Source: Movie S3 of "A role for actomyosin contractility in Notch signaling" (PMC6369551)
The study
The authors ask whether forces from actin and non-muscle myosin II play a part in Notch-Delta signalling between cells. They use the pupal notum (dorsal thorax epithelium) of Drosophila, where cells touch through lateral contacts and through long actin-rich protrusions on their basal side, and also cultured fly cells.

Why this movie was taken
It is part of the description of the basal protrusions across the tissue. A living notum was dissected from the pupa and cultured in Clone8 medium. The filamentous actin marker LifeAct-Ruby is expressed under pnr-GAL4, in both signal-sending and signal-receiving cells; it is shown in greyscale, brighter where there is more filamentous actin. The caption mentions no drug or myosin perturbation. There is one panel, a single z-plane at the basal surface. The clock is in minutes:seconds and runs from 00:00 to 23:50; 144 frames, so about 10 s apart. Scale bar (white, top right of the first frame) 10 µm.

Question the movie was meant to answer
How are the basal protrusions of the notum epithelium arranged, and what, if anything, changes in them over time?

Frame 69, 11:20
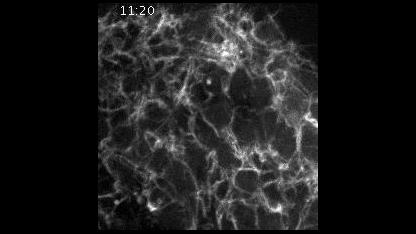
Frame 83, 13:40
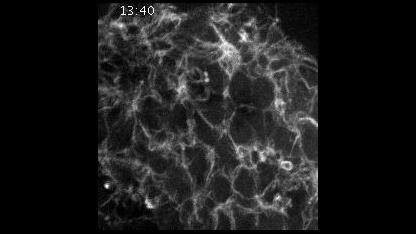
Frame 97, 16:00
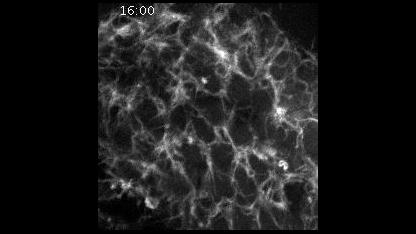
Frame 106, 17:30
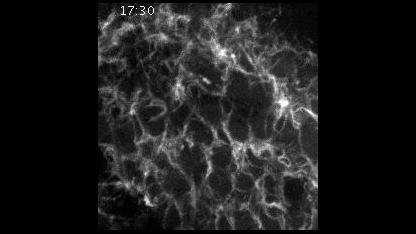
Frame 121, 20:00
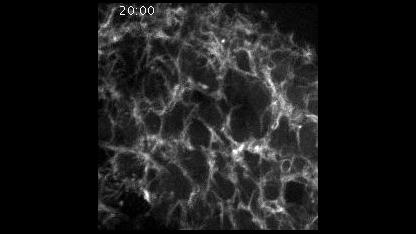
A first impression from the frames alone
A curled F-actin structure changes shape repeatedly but stays at one fixed site for about ten minutes. A bright patch seen at 10:50-11:30 hollows into a closed ring of about 2-3 µm (12:10-14:10). It then becomes a horseshoe (14:50-16:20), a flattened arc and thin oval (17:00-17:40), and a wider, thinner-walled ring (19:00-20:20), which is lost by about 21:30. On the contact sheets its centre stays within roughly 1 µm while the bundles around it are rebuilt. Its wall is among the brightest actin in view at first, then thins and dims. A free protrusion loop or a drifting vesicle would not be expected to hold position this well. Inference: it may be anchored, for example an adhesion rosette or podosome-like ring, a membrane cup at a fixed endocytic site, or the base of a vertical protrusion cut across. That it is one object throughout is likely, not proven.

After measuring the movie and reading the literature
A small actin ring crumples and reopens
On the underside of one cultured fly-thorax tissue, a single very bright ring of actin about 2-3 micrometres wide crumpled into a horseshoe and reopened as a wider, fainter ring over about ten minutes without leaving its spot; it was the only such event found, and what it is cannot be told from this one-colour, one-plane movie.

What this object is cannot be settled here. A z-stack, a membrane or myosin marker and a fluid dye are what the claim needs, and none exists for this movie. What follows concerns one object in one explant.

The underside of the fly notum is a restless mesh of actin-rich protrusions. In its lower right, a bright knot settles at one place by about 11:20, hollows into a ring, crumples into a notched horseshoe near 15:00, flattens to an arc with a slit-like lumen, reopens as a wider, thinner ring, and merges into the mesh at about 21:00. Every frame was viewed and the shapes join smoothly, so this is one object. A search of the whole movie for the same sequence gave five candidates at its loosest setting and one at the strictest settings; by eye only this one of the five is real. Two other movies show none in sampled frames, but use another label and projection.

From frame 70 to 126 the centre stays within 0.82 um of its mean. The ring is about 2 by 3 um early and 2.4 um at mid-wall late. It is the brightest compact body in 13 of 63 frames. Its signal peaks twice, then falls about five-fold while its surroundings lose about 8% and their focus is steady. Depth change of this object alone remains possible.

The first reader's argument from fixity is weak: other loops and bright blobs in the mesh can be just as steady. Adhesion is therefore not indicated.

I infer a closed actin wall that gathers and later thins, most likely round a small basal process (35%). Detrended, lumen area and actin run opposite in both clean stretches. Against this, the raw values in the first stretch and the frame-to-frame changes in the second do not. The ring's interior is brighter than the dark gap but ordinary among 203 other loop detections, so it does not separate cytoplasm from trapped medium. A rolled protrusion (27%) and an actin-coated cup (25%) stay live.

The source paper reports network flux, buckling and myosin-dependent pulsing, and does not mention the ring (supplements). The nearest published shape sequence is the coated, squeezed macropinosome of human cells, with a phase of about 40 seconds. What is left as new is a single, longer-lived example in a fly tissue: real, unexplained and of modest interest.

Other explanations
1. Rolled or looped basal protrusion, about 27%. For: thin-walled loops are common here (about 31 detections per frame, many mesh holes) and the paper reports buckling protrusions with about 10 min lifetimes. The first reader's reason against it, that a loop would drift, fails: other loops hold position as well. Against: the horseshoe looks like an infolded closed wall; none of the other loops detected showed the sequence (0 of 4 further candidates).
2. Actin-coated cup, macropinosome or phagosome, about 25%. For: dense coat, crumpling, then a round thin-coated ring resemble coated macropinosomes. Against: the published transient phase lasts about 40 s, this one minutes. Interior level neither supports nor excludes it.
3. Adhesion rosette or podosome-like ring, about 5%. For: fixed site. Against: fixity is ordinary here; crumpling to a notched horseshoe is not expected of one; no marker.
4. A structure sampled at changing depth, about 5% as the whole story. The focus measure of the surroundings is flat, but a depth change of this one object cannot be excluded.
5. Other or unidentified, about 3%. Chance chain of separate objects, drift, bleaching and splicing are not supported.

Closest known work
Nearest in shape: PMC8590015 (opened, passages): newly formed LifeAct-coated macropinosomes are squeezed, some collapse, and become round after uncoating. Same: coat, crumpling, round thin end state. Different: human RPE1 cells, about 40 s transient phase, vesicles move inward.
Nearest in tissue: PMC6369551 (opened; source): basal flux, buckling protrusions, lifetime 9.9 min, pMRLC at protrusion bases; no ring.
PMC8960877 (opened, passages): filopodia bend, buckle and coil; cultured cells, no closed ring that reopens in the passages read.
PMC11001887 (opened, passages): basal actomyosin pulses in fly follicle cells; cell scale.
PMC10958205 (opened, passages): collagen IV basement membrane under notum by 14 h APF, some puncta moving, some stationary; no actin.
PMC5481797, PMC4289068 (abstracts only): circular dorsal ruffles in cultured cells. PMC8130409 (abstract only): invadosomes.
Left as new: one such event, lasting about ten minutes, on the basal side of notum epithelium. The search was 11 queries of open papers, so absence is weak evidence.

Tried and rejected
Threshold tracking lost the dim ring after frame 105; a closed polar contour was fitted and overlays checked by eye. It fails at 91-105. A ring-template search and seven top-scoring cases gave irregular loops in bundles and one brief small bright ring (near 238,37, frames 74-76), none with the full sequence. A systematic sequence search found no second event. One combined script gave no output and was split and rerun. Total signal correlates with focus (-0.75) and field mean (0.56) as slow trends; differenced values show no link to focus (0.06, p 0.67). My earlier argument that the interior favours cytoplasm was dropped after the loop comparison.

